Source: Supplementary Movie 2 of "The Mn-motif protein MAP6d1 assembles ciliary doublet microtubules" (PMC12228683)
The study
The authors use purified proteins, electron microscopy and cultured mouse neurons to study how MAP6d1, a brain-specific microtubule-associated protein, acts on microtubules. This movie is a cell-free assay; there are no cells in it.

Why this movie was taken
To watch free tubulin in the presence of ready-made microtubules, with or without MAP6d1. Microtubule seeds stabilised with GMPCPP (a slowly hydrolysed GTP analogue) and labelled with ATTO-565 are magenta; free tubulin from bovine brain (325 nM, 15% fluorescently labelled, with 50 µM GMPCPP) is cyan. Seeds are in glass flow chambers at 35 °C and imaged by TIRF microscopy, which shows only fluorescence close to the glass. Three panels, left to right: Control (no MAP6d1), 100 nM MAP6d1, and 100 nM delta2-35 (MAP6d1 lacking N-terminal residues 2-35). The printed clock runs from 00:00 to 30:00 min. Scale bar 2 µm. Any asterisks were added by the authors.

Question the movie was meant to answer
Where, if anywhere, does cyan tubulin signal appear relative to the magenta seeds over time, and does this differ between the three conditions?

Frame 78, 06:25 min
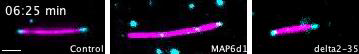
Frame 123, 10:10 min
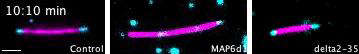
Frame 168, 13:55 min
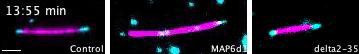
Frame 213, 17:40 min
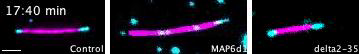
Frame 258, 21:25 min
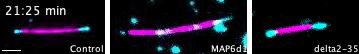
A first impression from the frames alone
Tubulin deposits start at a few fixed shaft sites and spread from them, never coating the seed. The main site appears near 04:30 and widens to about 2 µm; the second becomes firm only near 16:15 and reaches about 1 µm. The lattice between stays bare, and neither the control nor the delta2-35 shaft develops a growing deposit. Gradual gain at fixed places suggests rare initiation followed by easier spread, as expected if a defect or local MAP6d1 accumulation creates an edge that keeps capturing tubulin. Dependence on residues 2-35 is suggestive, but there is one seed per condition and the MAP6d1 seed is longer and brighter.

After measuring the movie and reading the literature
One tubulin patch lengthens along a microtubule
On the single MAP6d1-treated microtubule shown, free tubulin settles at two lasting places and one of the two deposits clearly lengthens in both directions, which the authors already report in words as recruitment followed by elongation.

What could not be tested comes first. MAP6d1 is not labelled, no damage was introduced, and there is one seed per condition, so neither a lattice defect nor local MAP6d1 build-up can be examined. Two tests also failed to support the reading: stepwise arrival cannot be told from smooth growth at the second site, and two or three starting points are hardly more than the 0.8-1.2 clusters expected to land on the seed by chance.

What is seen is narrower than the first reader's statement. On the single MAP6d1 seed, tubulin forms two lasting shaft patches with dim lattice between them. One of the two clearly lengthens. It starts at 04:35 and reaches 2.0-2.5 µm, wider than any glass cluster measured (at most 1.26 µm), with new signal added progressively farther out. The second starts by 03:00-05:50, not 16:15, and mainly brightens; at 0.88 µm it is no wider than a large cluster. The one control and one delta2-35 shaft show no growing deposit.

The main patch spreads both ways, unevenly. Its left edge moves at 53, 15 and then 59 nm/min; its right edge at 102, 26 and then 5. The active phases approach the seed's own tip (60-85), which suits polymerisation. Over the whole record, however, the edges average 40 and 27 against 76 for the tip, so equal speed is not claimed. Six of seven glass clusters do not grow; the seventh does, though it lies in line with the seed's end and may be end growth.

Polymerisation after rare initiation is my best explanation for the main patch (about 55%), with serial cluster landing the chief rival (30%). The patch is about 1.6 times brighter than the tip extension, which is awkward for one B-tubule; bundling, extra layers, non-lattice tubulin, TIRF height or display scaling remain open.

The authors already have the main result. Fig. 2e prints this seed with arrowheads on both patches, and the text notes elongation along the microtubule, citing this movie. Their counts, about 61% recruitment with MAP6d1 versus 10% with delta2-35, address the N-terminal dependence far better than one seed. Nearest independent work is peptide-driven doublet formation and TPX2-tubulin condensates. What remains is a one-seed description of speed, pauses and brightness, which I did not find in the passages read. Interest is modest; kymographs of the authors' other recruited microtubules would settle it.

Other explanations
1. Serial landing of tubulin clusters, 30% as main cause; more likely for site 2 than for the main site. For: with 7-10 off-seed clusters, 0.8-1.2 landings on the seed strip are expected by chance, so two or three starts are not clearly more than chance; site 2 brightens by jumps (frames 71, 194, 283); no test excludes it there. Against, at the main site: ordered outward additions. Step and ramp fits do not decide for site 2 (SSE 48958 vs 48531); ramp is better at the main centre (36044 vs 44943), but tip pixels also give step-like fits.

2. MAP6d1-tubulin condensate wetting the seed, 10%. TPX2 does this on GMPCPP seeds. For: excess brightness. Against: no fusion or rounding seen. MAP6d1 is unlabelled, so untested.

3. Lattice-defect repair as sole cause, under 5%: would not readily hold more tubulin than a whole microtubule. A defect as starting point is untested; the main site lies beside the seed's bend, 1 of 2 sites.

4. Display or compression artefact: rejected; edge outlines are faint and constant, and the same patches are in the published figure.

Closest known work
Nearest: PMC12228683 (source, opened): same seed, same patches, elongation stated. Left as new: only edge speeds, pauses and relative brightness, on one seed.

PMC11951922 (opened by passage): tau-peptide display recruits new tubulin with GMPCPP onto labelled microtubules, making doublets and bundles; co-localisation in the passages read, not spread over time.

PMC6959270 (opened by passage): TPX2-tubulin condensates on GMPCPP seeds over time, with fusion.

PMC7280784 (opened by passage): tubulin fills damaged lattice and plateaus; inside the wall.

PMC8798045 (opened by passage): SSNA1 marks damage; the MAP is followed, not tubulin patches.

B-tubule assembly after removing tubulin tails is ref. 43 of the source, not found in searches (18, 27, 34). I recall bidirectional elongation there; unchecked, and it would make even two-way spread known.

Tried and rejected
Rejected or narrowed: 'second site firm only at 16:15'; spreading at both sites; my own statement that patch edges move at tip speed, true only in chosen phases; 'clusters never grow' (6 of 7). Artefacts checked: repeated frames none; drift 1-2 px, corrected; 0-6 clipped cyan pixels in the main patch; no matching jumps at frames 194, 237, 283 in clusters c1, c3 or other panels, although a large cluster landed by the tip near frame 229; sideways patch offset mostly within 0.5 px (0.56 at most). Undecided: steps versus ramps; chance landing; bend as cause.

